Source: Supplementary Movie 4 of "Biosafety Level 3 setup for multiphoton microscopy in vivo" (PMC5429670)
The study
The authors build sealed cabinets around a multiphoton microscope and its laser so that dangerous pathogens can be imaged safely. As an example application, they film immune cells in lung tissue from mice infected with Mycobacterium tuberculosis.

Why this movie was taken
It is the high-zoom view of infected lung, filmed with the cabinet at low negative pressure (20 Pa); companion movies show uninfected lung and infected lung at 90 Pa. The sample is a live vibratome slice (about 900 µm) in medium at 37 °C, from a Macblue x CD11c-YFP mouse infected intranasally with the virulent strain H37Rv expressing DsRed (the text gives 36 days after infection; not restated for this movie). Macblue (CFP) and CD11c-YFP each label several lung immune cell types, including monocytes, macrophages and dendritic cells. Colours are not stated but appear to be blue for CFP, yellow for YFP and red for DsRed bacteria. Single panel from z-stacks; 30 frames over about 37 min (printed clock), about 77 s apart if evenly spaced. Scale bar 20 µm.

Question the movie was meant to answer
How do Macblue and CD11c-YFP cells behave over time in infected lung, including near bacteria?

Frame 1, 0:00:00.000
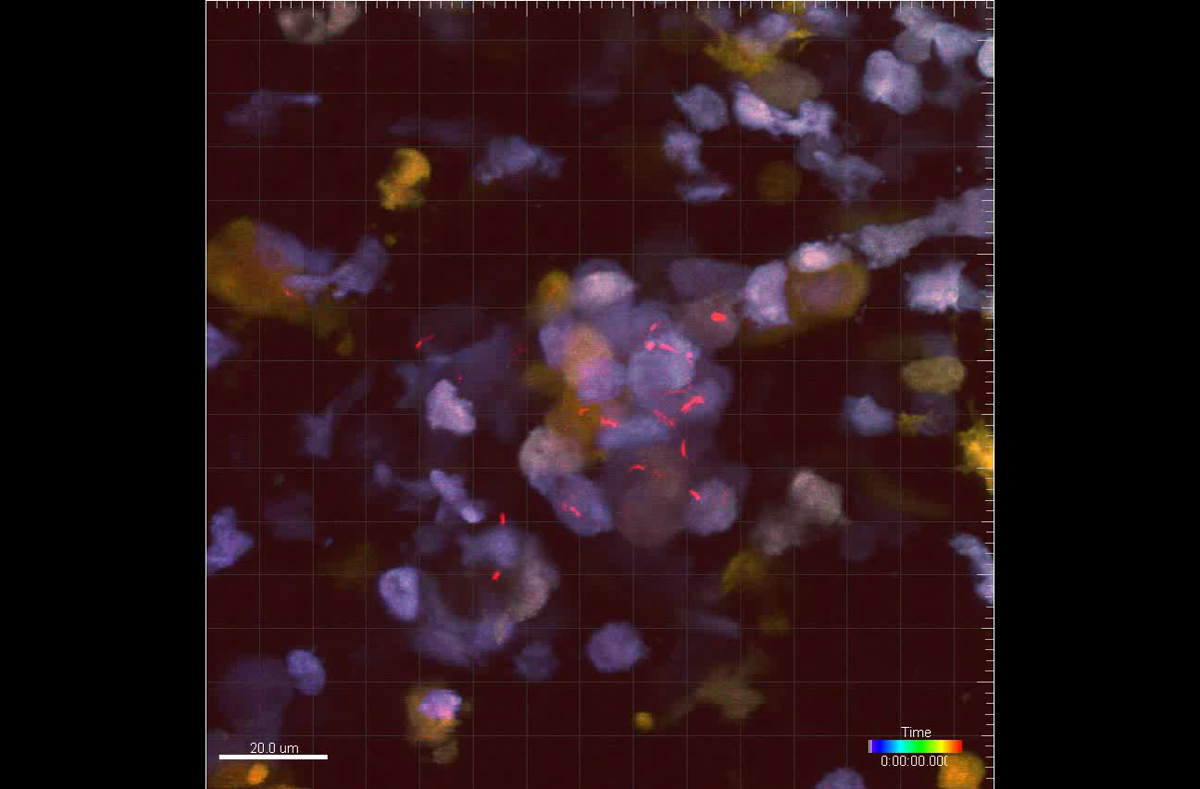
This lung slice holds the mononuclear phagocytes that both fight *Mycobacterium tuberculosis* and shelter it. In other work, alveolar macrophages take up inhaled bacilli first. Recruited monocytes then mature into macrophages and dendritic cells, and the bacilli survive in them by blocking phagosome maturation. Infected and uninfected cells pack together into lesions that contain the bacteria but also supply new hosts. Macblue CFP and CD11c-YFP mark overlapping sets of these cells, so neither reporter alone identifies a cell type.

At the start, an aggregate about 40–50 µm across is already established: rounded, closely apposed cells, mostly CFP-positive, with some YFP-positive cells and some apparently carrying both reporters. Most DsRed bacilli, rods a few micrometres long, lie among or over these cells, singly or in small groups. Many are probably intracellular, though a projected z-stack cannot prove it. A few rods lie away from brightly labelled cells, perhaps in unlabelled hosts. Nearby, CFP cells ring a dark space holding a bacillus, possibly an airspace or a large unlabelled cell.

Around the aggregate, cells are sparser, and several are elongated or irregular, shapes that suggest crawling or probing. The time series will test which cells migrate, which stay put, and whether contact with bacteria matters.

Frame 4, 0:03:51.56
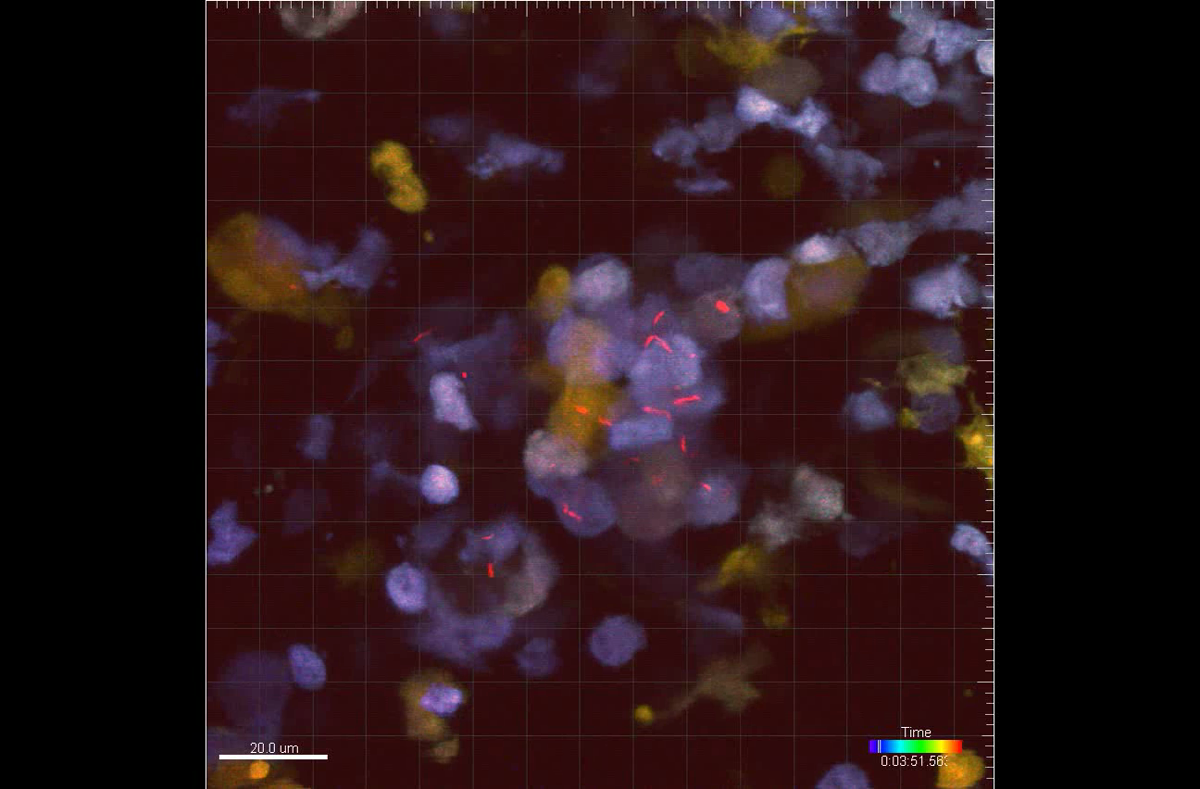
The phagocytes in the lesion are staying together while some loosely attached cells around it remodel quickly, probably through actomyosin-driven cortical contraction and protrusion. The aggregate's cells shift and reshape against one another, but none clearly leaves. Just outside it, an elongated CFP cell rounds up within four minutes, and an outlying YFP body, two-lobed from the start, lengthens from about 13 to 16 µm as its lobes turn. It could be one cell squeezing or two cells in contact; division is not shown. Farther off, a rounded YFP-positive cell becomes ragged, as if extending protrusions. These cells change differently while many neighbours hold position, so slice drift alone cannot explain it.

The bacilli also turn and shift by a few micrometres. One rod moves about 5 µm and now overlies a CFP cell of the ring. *M. tuberculosis* has no flagella, so host cell movement or internal transport probably carries these rods; changes in depth could add to the apparent turning. No fresh uptake is demonstrated.

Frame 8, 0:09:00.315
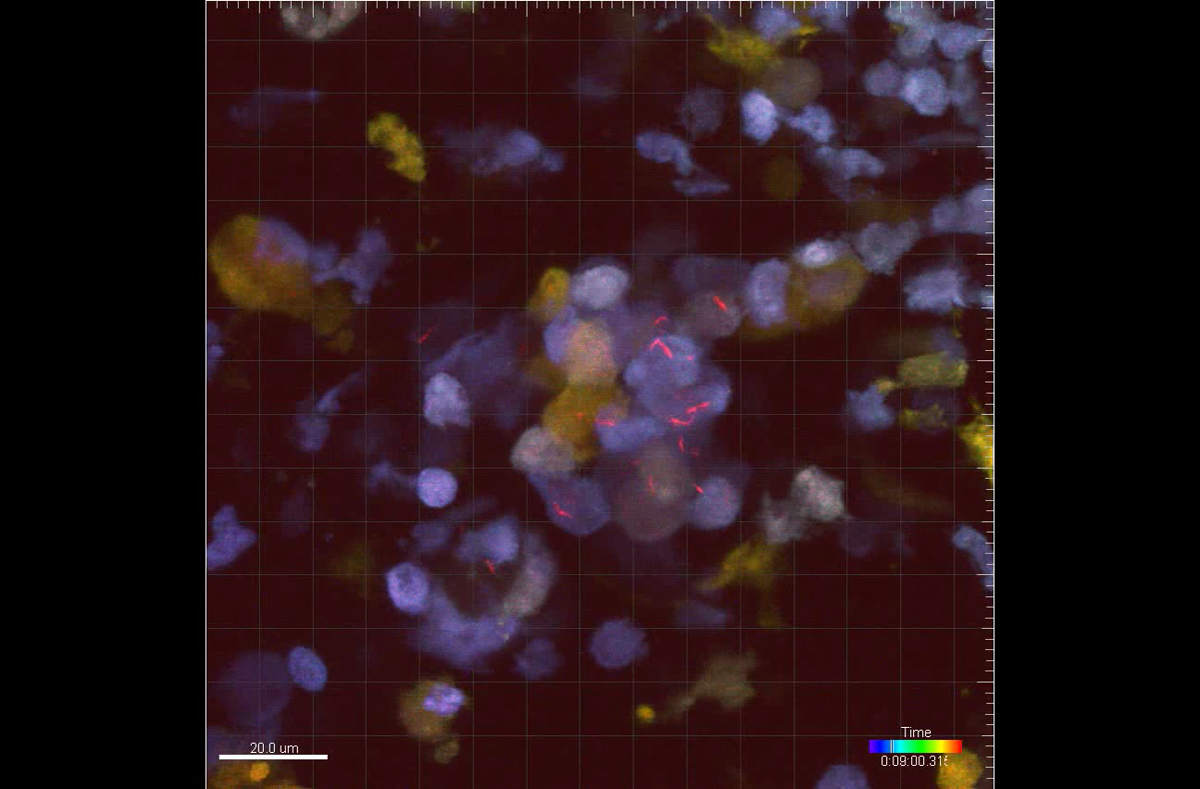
The fastest thing near the lesion is now a bacillus. The rod that overlay the ring's CFP cell shifts about 5 µm to that cell's edge in 77 s, then appears about 7 µm away along the thin process of a faint CFP cell beside the ring, and by 9:00 is a dim spot in the gap between them, if it is one rod throughout. A rod cannot swim, so the faint CFP cell or an unlabelled leukocyte may be carrying it; free drift in fluid is also possible. Its dimming is not evidence of killing.

The outlying two-lobed YFP body jumps about 6 µm by 5:08 and stays there, keeping both lobes. Some cells here are therefore motile, though whether this is one cell or two in contact is open. The ragged YFP cell across the lesion draws back into a smoother block, but its thin arm leaves a small, linked YFP body against a CFP neighbour. This could be a large protrusion or a second cell coming into view.

Within the aggregate, cells bulge and slide by only a few micrometres, infected hosts remain in place, and most rods turn slightly with them, which fits carriage by their hosts.

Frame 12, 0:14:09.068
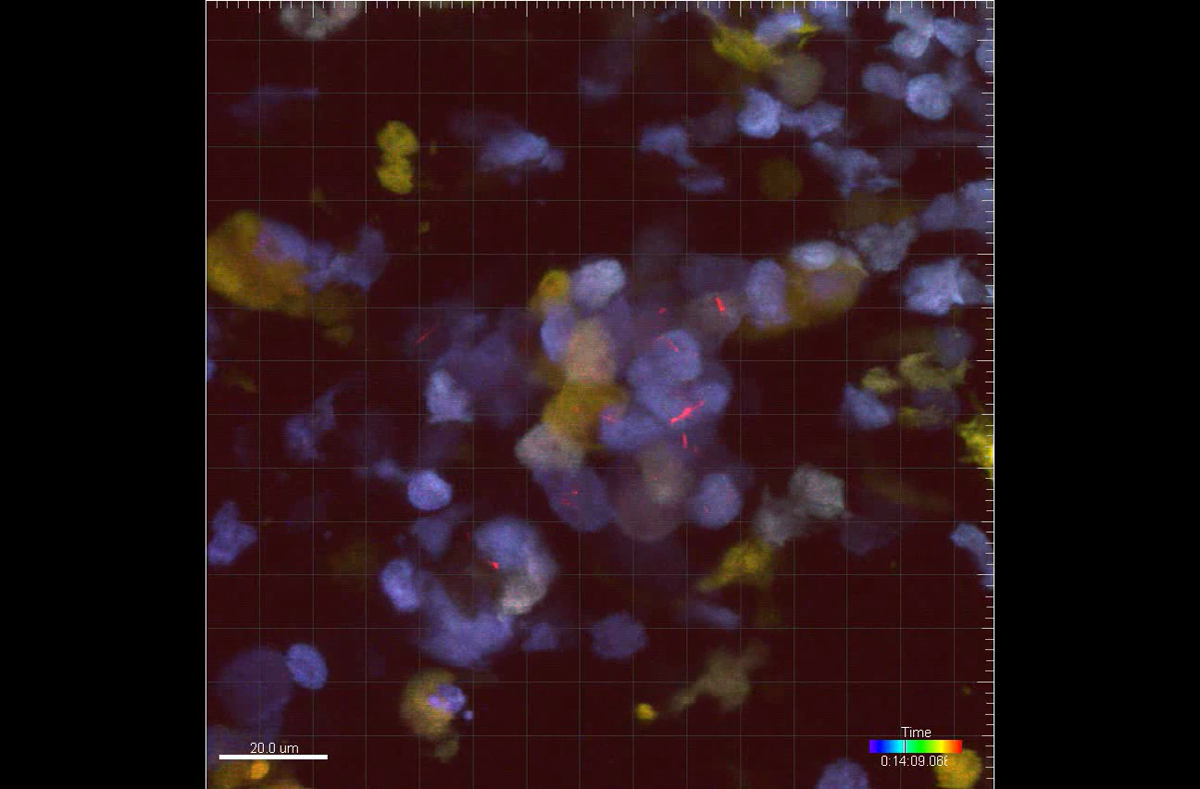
The phagocytes bordering the dark space are rearranging while the infected core holds together. A CFP cell there shifts about 3 µm along the rim and rounds against its dual-labelled neighbour, which contracts from a crescent into a compact body, probably by cortical actomyosin tension. The bacillus beside them dims, then brightens again without leaving, supporting depth change over killing. A small CFP cell just below the ring shrinks to less than half its outline between 10:17 and 14:09 while keeping its brightness, so it is retracting or slipping under the ring more than leaking its contents.

In the aggregate, rods over the large pale cell brighten and then fade within minutes, while two rods in the CFP cells swing together into one streak. Their hosts barely move, so internal transport or cell tilting probably turns them. Growth is excluded: this species divides in roughly a day.

The outlying YFP body keeps its two lobes as they turn, consistent with two adherent cells or one repeatedly constricted cell. Across the lesion, the YFP cell turns ragged again and the small body beside it enlarges. Farther below the ring, a CFP cell apposed to a YFP cell begins to dim and now has tiny CFP bodies beside it, perhaps blebs or early fragmentation.

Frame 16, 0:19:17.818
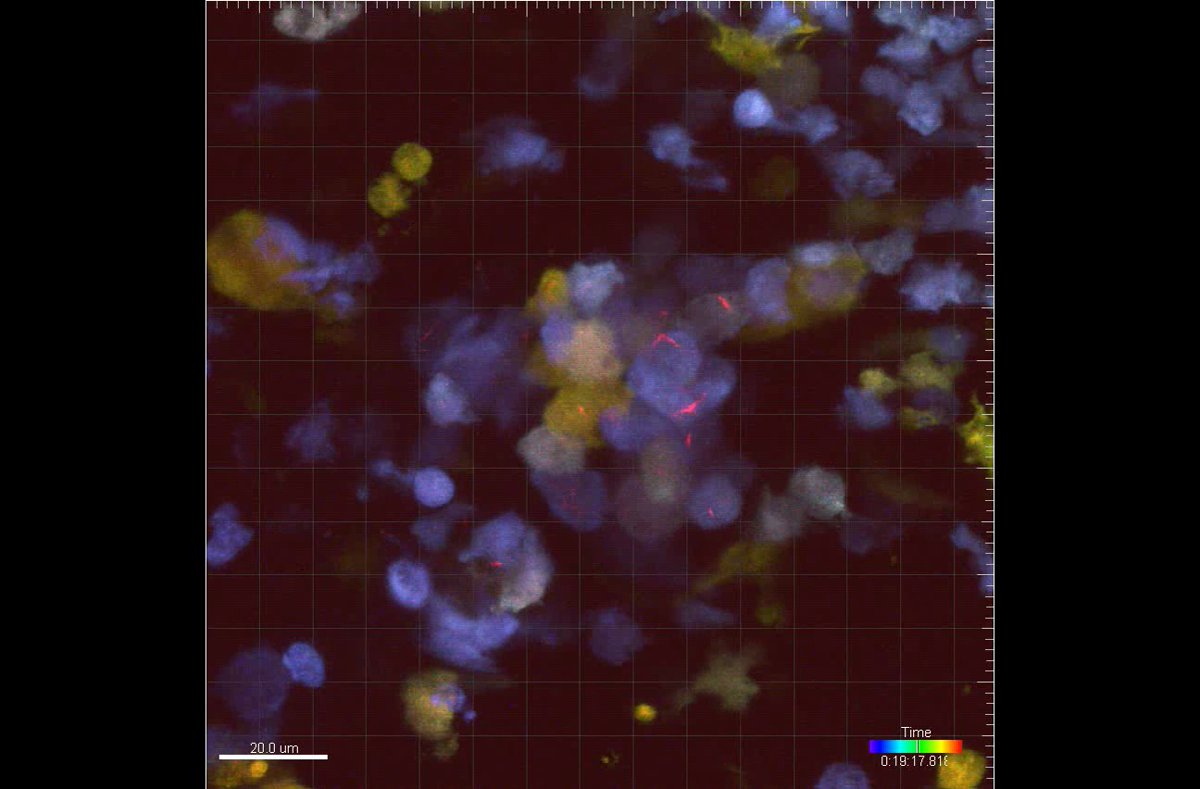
The outlying two-lobed YFP body, shifted about 4 µm since 14:09, resolves into two rounded bodies, each about 7 µm across, as the lobes turn relative to each other and the waist narrows to a bare contact or small gap. Two touching cells pulling apart fits this better than one squeezing cell. Late cytokinesis remains possible, but no mitotic figure is visible and the two lobes have been present since the start.

Phagocytes outside the infected core still differ in behaviour. A CFP cell away from the lesion rounds into a slightly smaller, brighter sphere, probably by cortical contraction, while a branched YFP cell beyond the ring keeps its star shape in place with little change, so active and quiet cells lie within tens of micrometres of each other.

The core holds together as its bacilli reorient. Rods in a CFP host gather into a bent pair near its edge; the long streak below shortens only in the last minute or so, suggesting tilting or internal transport. A rod over the pale cell reappears briefly, then vanishes again, supporting depth change over killing.

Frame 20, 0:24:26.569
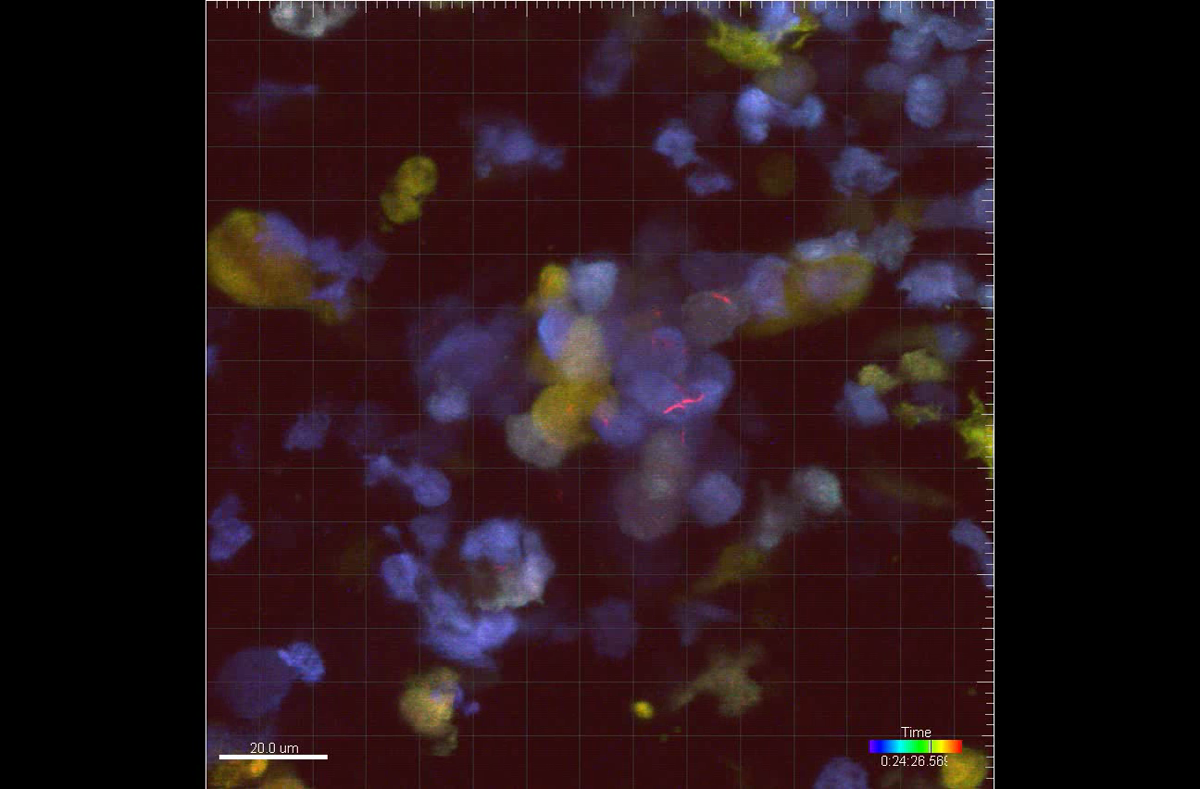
An infected phagocyte at the aggregate's edge probably dies by lysis. Its CFP had dimmed by nearly half since the start yet still fills the cell at 20:35; about 60% of the remainder is lost by 21:52 and all of it by 23:09, without return, while the cells touching it stay visible. A faint DsRed trace remains where its bacilli lay, which argues against the whole cell crawling away. Membrane rupture would release soluble CFP this quickly and leave the bacteria behind. In cultured human macrophages, H37Rv causes lytic death partly through ESX-1, and bacilli left in the dead cell can be taken up by neighbours (PMC7210277). Movement out of depth or slicing injury remain possible: the slice itself shifts by about 0.6 µm over these minutes. No re-uptake is seen.

Elsewhere, the hosts stay in place. The bent rods fade abruptly as their host's CFP also dims, which suggests a depth shift, while the streak below lengthens to about 9 µm, again suggesting tilting.

The two outlying YFP bodies press back into one bilobed outline, so my reading of two cells pulling apart was premature; contact is reversible. The CFP cell that had rounded outside the lesion elongates again, so it was not dying.

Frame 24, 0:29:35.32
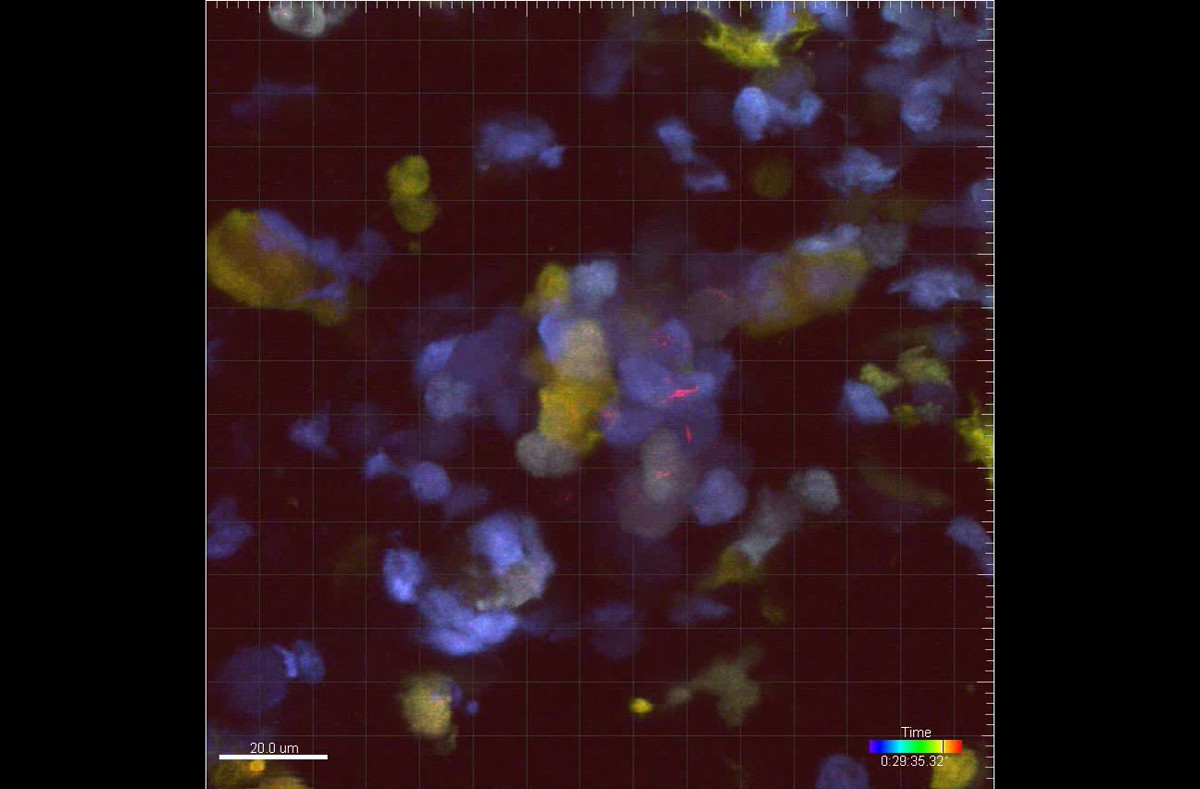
The aggregate's phagocytes are active in place: a large YFP cell at its centre changes from a smooth sphere to an angular, ragged-edged block between about 25:40 and 29:35, while staying attached to its neighbours. Patchy protrusion along a tethered cortex would explain this. Living in the lesion's core therefore does not immobilise a cell's surface.

Beside the ring, a faint CFP cell that had held the same gap since the start stretches out and, between 27:00 and 29:35, shifts several micrometres toward the aggregate, vacating the gap. This looks like amoeboid crawling, so cells here can move as well as reshape.

The dual-labelled cell bordering the dark space becomes lacy, with bright granules along its inner edge. It could be ruffling around the bacillus or starting to degenerate. The bacillus itself comes and goes between frames, so uptake is not shown.

Rods sharpen over the pale cell below the aggregate by 27:00 and persist, while those over the upper pale cell fade along with that cell. Opposite changes suggest local depth shifts rather than bacterial growth or killing.

The faint DsRed trace below the aggregate persists without CFP around it, compatible with lysis but not proof. The outlying YFP pair rotates and again resolves into two unequally bright discs, favouring two adherent cells.

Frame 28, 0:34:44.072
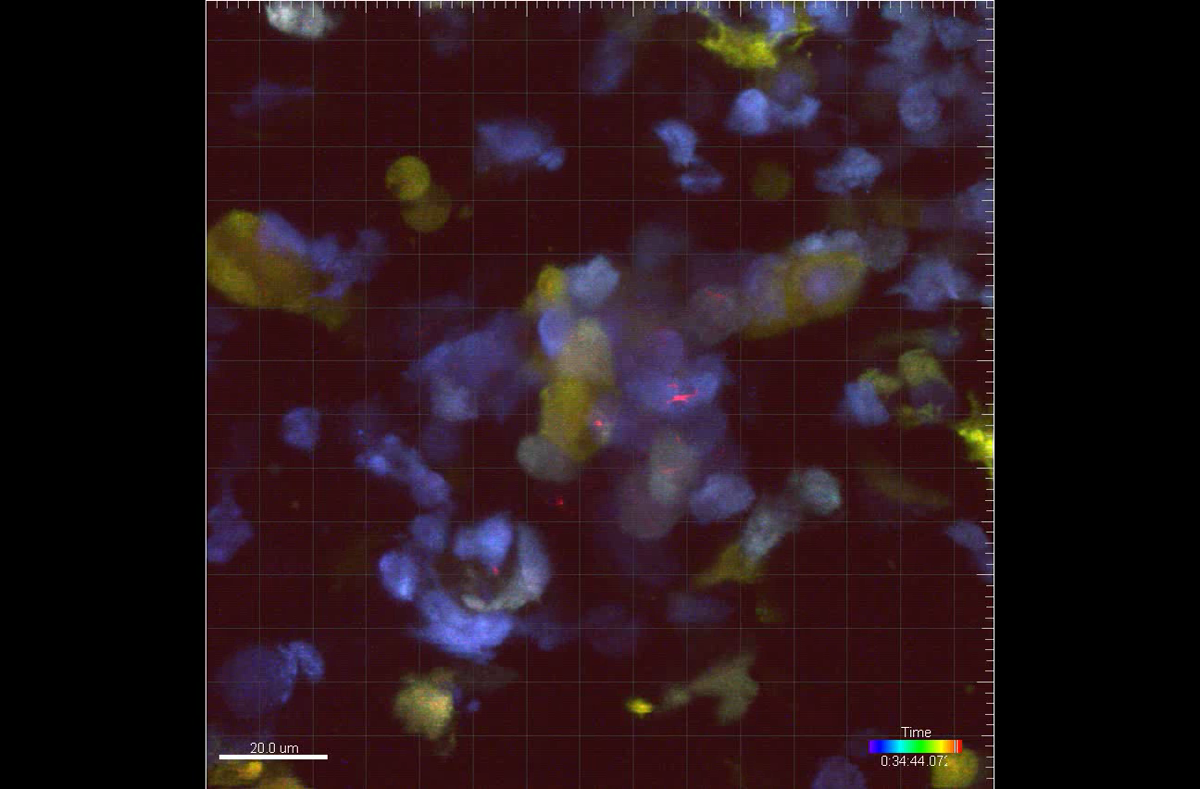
The phagocytes around the dark space are reorganising rather than dying. The dual-labelled cell, lacy at 29:35, smooths into a crescent by 34:44 and keeps its fluorescence, so my suggestion of degeneration now looks unlikely; ruffling followed by cortical retightening fits better. Its CFP neighbour draws away, opening a cleft between them. The bacillus stays visible beside them from 30:52 onward, yet neither cell clearly engulfs it.

Outside this ring, loosely linked CFP cells elongate, and from 32:09 a CFP body again fills the gap between them and the rim. It is probably the faint cell that stretched away minutes earlier: displaced by about 8 µm at 30:52, it returns and rounds by 33:26. That is a short excursion and return, not recruitment of a new cell; a change in depth could contribute.

In the core, the angular YFP cell becomes smoother and duller but stays attached, while the bacilli beside it brighten. The rods in the CFP host fold into a compact cluster, consistent with reorientation inside a stationary cell. The DsRed spot left below the aggregate brightens from 33:26 without CFP returning, so those bacteria persist, possibly extracellular or in an unlabelled host.

